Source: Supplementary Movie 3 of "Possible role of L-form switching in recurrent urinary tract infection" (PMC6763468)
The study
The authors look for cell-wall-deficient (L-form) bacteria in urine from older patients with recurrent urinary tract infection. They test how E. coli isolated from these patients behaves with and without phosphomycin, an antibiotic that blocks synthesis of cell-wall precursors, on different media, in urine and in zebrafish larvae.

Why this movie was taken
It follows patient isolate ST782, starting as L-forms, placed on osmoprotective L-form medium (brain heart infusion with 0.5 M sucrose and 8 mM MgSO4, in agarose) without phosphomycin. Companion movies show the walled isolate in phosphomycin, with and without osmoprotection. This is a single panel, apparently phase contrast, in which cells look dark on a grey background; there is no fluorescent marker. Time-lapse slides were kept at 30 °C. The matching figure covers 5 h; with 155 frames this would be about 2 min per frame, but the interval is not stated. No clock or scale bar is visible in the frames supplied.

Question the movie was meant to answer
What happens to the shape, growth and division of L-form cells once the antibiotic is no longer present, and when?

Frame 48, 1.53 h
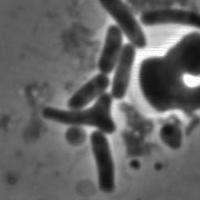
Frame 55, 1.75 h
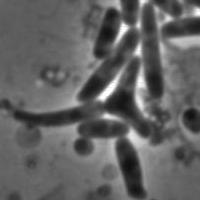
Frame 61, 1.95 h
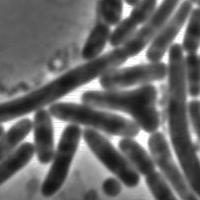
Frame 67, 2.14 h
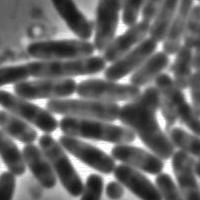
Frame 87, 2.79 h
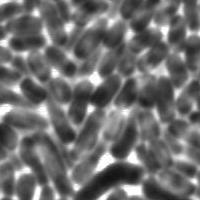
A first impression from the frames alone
The Y cuts off its arms one at a time, always close to the junction. Seen: rods separate from the Y at about 1.43, 1.53, 1.82, 1.88, 2.2, 2.4 and 2.69 h, from different arms, with cuts near arm bases and no clear simultaneous cuts. The core never divides across itself and finally becomes a two-ended bent cell when the last arm is cut. Known: Min oscillation and nucleoid occlusion place the FtsZ ring in rods, and cell geometry affects Min patterns. Inference: the three arms may compete for one FtsZ pool, with the longest or first DNA-free arm base winning, making the branched cell a sequential rod producer that corrects its topology by division. Sampling, recording jumps and unequal arm lengths could also create the order.

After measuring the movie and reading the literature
Y-shaped bacterium sheds its arms as rods
In one three-armed E. coli cell that had just regained its wall, seven visible cuts each removed what was then the longest arm, close to the junction, until a plain bent cell was left; arms that divide independently once long enough would give the same picture.

The central tests cannot be passed here: there is no FtsZ, Min or DNA marker, no scorable second cell, and the timing test came out against coordination. What remains is a good description of one cell.

When these E. coli L-forms rebuild their wall, most settle into rods, but one takes on three arms. It is the cell arrowed in the paper's Fig. 4c. Its arms elongate, are cut off near the junction as ordinary-looking rods, regrow and are cut again. Seven cuts are visible, at frames 44-45, 47-48, 56-57, 58-59, 66-68, 74-75 and 81-82. The core ends as a two-ended bent cell; it stays wholly in view only a few frames longer, so whether it later divides across itself is unknown.

In 7 of 7 visible cuts the arm removed was the longest as traced: 58-117 px, against at most 54 px for intact arms in those frames. Two traces have uncertain tips; without them it is 5 of 5. The last case is close (81% of jittered traces). Because a cut shortens an arm, longest-first is largely what independent growth predicts. A sharp threshold is not shown either: the gap is only 4 px, and the W arm was still attached at about 110 px.

The idea that arms compete for one FtsZ pool goes beyond the data. Three independent arms with about seven cuts show no coincident cuts in roughly 64% of simulations. Visible constriction is brief: the width profile saw the W constriction but missed the NE and SE arms one frame before separation. The recording also jumps. Between frames 57 and 58 the field fills with cells, the SE arm more than doubles and the N arm is lost, so at least one cut is missing and arm identity is inferred. Figure labels suggest about 5 min per frame, so the finding's hours should not be used.

The paper mentions appendages and later binary fission and shows the cell, but gives no order. Regenerating giant protoplasts with three or more poles that divide from each pole are in print (PMC6463199). Branch lengths are known to shape Min patterns in Y-shaped E. coli (PMC6117030); the original study, whose title includes division dynamics, could not be opened.

Conclusion: a clear single example of a branched revertant resolving itself arm by arm, most simply by ordinary rod division in each arm.

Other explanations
1. Arms compete for one FtsZ pool and the longest wins. For: longest in 7/7 as traced; the W arm overshot to 117 px. Against: no marker for FtsZ, Min or DNA; independent growth gives the same order; the absence of coincident cuts is uninformative; coexisting rings cannot be excluded because constriction goes undetected one frame before two of the cuts. About 15%.
2. Branch-length-dependent Min patterns choose the arm, without shortage of FtsZ. For: branch lengths change Min patterns in Y-shaped E. coli (PMC6117030). Against: not imaged here, and compatible with the best explanation. As sole cause about 10%.
3. The order comes from sampling and tracing. For: one cut unseen, S cut in a jump, two ambiguous tips. Against: six of seven visible cuts fall between frames without a jump. About 5% for the order as a whole; it does undercut 'no simultaneous cuts'.

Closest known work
Nearest opened: PMC6463199 (passages): of regenerating E. coli giant protoplasts that deformed and divided, 11.8% 'formed three or more poles, and elongated and divided from each pole'. Same: multi-armed, wall-regenerating E. coli dividing from each pole. Left as new: only the frame-by-frame order and arm lengths in one cell of a patient isolate after phosphomycin.
Probably closer but not readable: PMC2258890 (Varma, Huang and Young 2008; tried, not in the open collection); its title covers branch lengths, Min oscillation and division dynamics in Y-shaped E. coli, and it may already state a longest-branch rule. Known only through PMC6117030 (passages opened, a check: Min patterns depend on relative branch lengths) and PMC4429545 (passages opened, a check: Min travels between branches).
PMC7991099 (passages opened): E. coli L-forms return to rods after drug removal; nothing on Y-shaped division in the passages returned. PMC5515816 (passages opened): branched Xanthomonas minC mutant with disturbed divisome; different organism and cause.

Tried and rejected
Tests the claim needs: (a) FtsZ, MinD and nucleoid imaging: cannot be run, no marker. (b) Coexisting constrictions: run with width profiles, failed its positive control (NE and SE missed one frame ahead). (c) Cut timing against independent arms: run, came out against coordination (63-65%); the period was assumed and the gap not modelled. (d) A repeat in a second cell: Movie 6 could not be scored. (e) A length null built from ordinary rods in the same movie: not run.
Automated arm segmentation was not pursued because cells touch from frame 58; lengths are hand traced, overlaid and jittered. Core rotation across the 57-58 jump, which would swap arm names, is not excluded. Nine literature searches gave no open paper stating a longest-arm order.

